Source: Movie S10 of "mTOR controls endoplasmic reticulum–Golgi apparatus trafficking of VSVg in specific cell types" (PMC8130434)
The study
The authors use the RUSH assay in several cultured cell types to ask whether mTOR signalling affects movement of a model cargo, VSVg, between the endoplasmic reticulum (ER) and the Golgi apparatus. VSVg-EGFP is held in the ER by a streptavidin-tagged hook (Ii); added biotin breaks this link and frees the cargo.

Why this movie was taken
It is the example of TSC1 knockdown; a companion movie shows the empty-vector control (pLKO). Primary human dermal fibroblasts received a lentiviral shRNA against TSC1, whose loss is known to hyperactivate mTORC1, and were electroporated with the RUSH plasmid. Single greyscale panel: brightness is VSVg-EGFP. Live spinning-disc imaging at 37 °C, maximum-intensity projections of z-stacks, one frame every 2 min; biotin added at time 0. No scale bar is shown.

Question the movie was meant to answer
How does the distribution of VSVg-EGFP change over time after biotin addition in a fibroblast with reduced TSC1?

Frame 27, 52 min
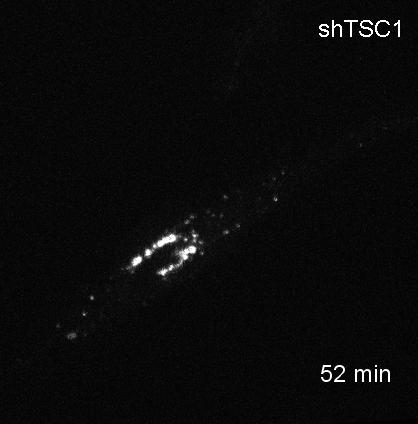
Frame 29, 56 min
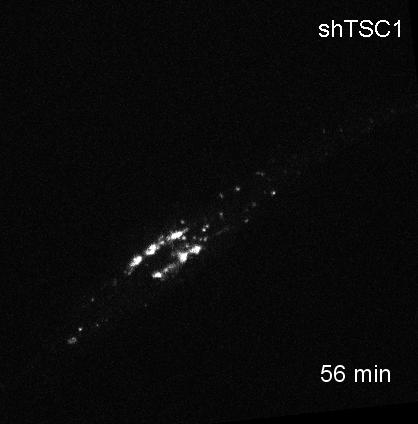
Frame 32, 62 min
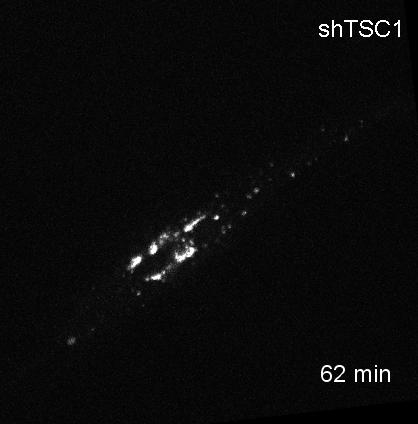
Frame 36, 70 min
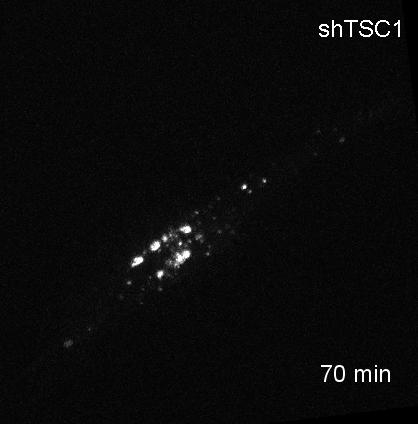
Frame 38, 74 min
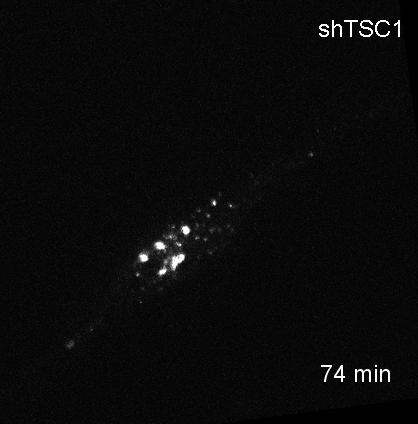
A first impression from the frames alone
The draining ribbon pearls into a few rounded knobs. Seen: a continuous ribbon pinches into knobs joined by thin, dim links (46-62 min), and the knobs become round and compact by 70-74 min. Inference: cargo may retreat into stable domains as links drain, the ribbon may split into ministacks, or tubular membrane may bead under altered tension. The rounding of knobs is more than expected from uniform emptying. The notes say the empty-vector cell also forms knobs, so TSC1 loss is not needed to explain it; high cargo load or light exposure could contribute.

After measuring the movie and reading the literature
Emptying Golgi ribbon ends as bright knobs
In one human fibroblast, the Golgi signal from a released wave of cargo changes from a continuous horseshoe to about five compact bright bodies, three of them round; it does not simply fade evenly, but one colour cannot show whether the Golgi membrane itself breaks.

The deciding test is missing: no second Golgi marker was imaged live, so this movie cannot say whether membrane breaks or cargo merely retreats.

What is seen, in 1 of 1 cell: VSVg gathers into a horseshoe beside the nucleus and does not fade evenly as it leaves. A notch appears at 38 min, gaps open by about 50 min, and by 70-74 min there are five or six compact pieces. At one fixed threshold the signal goes from one piece (905 px, solidity 0.45) at 34 min to seven at 60 min and five at 74 min (solidity 0.93). The peak frame dimmed to the same total stays at one or two pieces with solidity near 0.4. Onset is slightly earlier than stated, and three of four or five bodies become round; the largest is a lumpy cluster.

Some measurements go against a clean story. At a high threshold, dimming alone gives as many pieces, though less compact ones. At a low threshold the late bodies are still largely joined. A fifth to a third of bright pixels are clipped, though before clipping no matching hot spots are seen.

The best sign of reshaping is one rod at 60 min (axis ratio 0.16) that is round by 80 min (0.92). Retraction, emptying from one end, or turning in the projection would all do.

Repeats: 1 of 5 movies opened, partially and by eye. An untreated fibroblast breaks into beads and knobs but was partly beaded beforehand. A two-cell INK128 movie keeps its mesh while fading. The empty-vector movie was not reached; in Fig. 4c that cell goes from a compact body to puncta. TSC1 loss is therefore not needed.

The paper prints this cell in Fig. 4c, where the change is visible, but describes and plots only intensity. In one fixed, non-knockdown fibroblast at 90 min, GM130 is compact while much cargo lies in separate puncta. The nearest paper I opened reports that cargoes accumulate in the TGN before exit; what remains is only the live view in one fibroblast.

My reading, about 50% and inferred, is uneven draining: thin links empty first and cargo lingers in a few late-Golgi pockets, with some reshaping. Ribbon unlinking is the main rival at about 30%. Co-imaging a Golgi enzyme and TGN46 at unclipped exposure and low light would decide. It is real, fairly ordinary, and seen clearly in one cell.

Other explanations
1) The ribbon itself unlinks into ministacks or swollen bodies (about 30%). For: rod to round body and outward movement of that segment at frames 29-33, near-empty gaps. Against: compact GM130 at 90 min in Fig. 3d, but in one other, non-knockdown cell; late bodies still joined at threshold 40. Cargo load, light or stress could drive it, all untested. Methods give 40 mM biotin and Results 40 uM, probably a misprint.
2) Late knobs are post-Golgi or endolysosomal bodies (about 8%). For: persistent, no further loss. Against: several trace back to ribbon segments.
3) Display effect of a saturated, evenly dimming ribbon (about 9%). For: clipping, and equal piece counts at threshold 150. Against: solidity at both thresholds and the even ribbon before saturation.
4) Tension-driven pearling in the physical sense (about 3%). Knobs are few, unequal and unevenly spaced, and form over about 30 min.
TSC1 loss is not needed: an untreated fibroblast breaks up too, and so does the pLKO cell in Fig. 4c.

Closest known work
Nearest opened: PMC12508209 (passages): cargoes including RUSH VSVG move through the stack and accumulate in the TGN before a rate-limiting exit. Same: cargo held in a late compartment. Differs: HeLa, EM and bleaching. Left as new: only the live view, in one fibroblast, of one ribbon signal resolving into a few bodies; I saw none in the passages read.
PMC12237403 (opened, passages): exit is exponential, residence times vary, and export domains have been proposed. Differs: nocodazole ministacks.
Abstracts only, not opened: PMC11811055 (cargo-specific Golgi/TGN exit sites); PMC9263219 and PMC6713163 (ribbon linking and unlinking); PMC2732982 (tubules between cisternae form as cargo arrives).
No abstract among eight searches describes knob formation at the end of a RUSH wave; the search is limited.

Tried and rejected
Even dimming as a full explanation: rejected at threshold 100, but the piece count at threshold 150 does not separate it. Noise or one bad frame: rejected. Alignment rotation: cannot create gaps (established knowledge). Whole-Golgi collapse: minor spread 10.8 px at frame 18 and 10.3 px at frame 45; the major axis stretches to 24.0 px at frame 31, then shortens to 15.4 px, so the late bodies do come closer along the cell. TSC1 loss as necessary: rejected. All knobs round: rejected. Extra decoded folders lay on disk; I tried the viewer on three, it refused, and I did not read them by script because the five allowed openings were used.

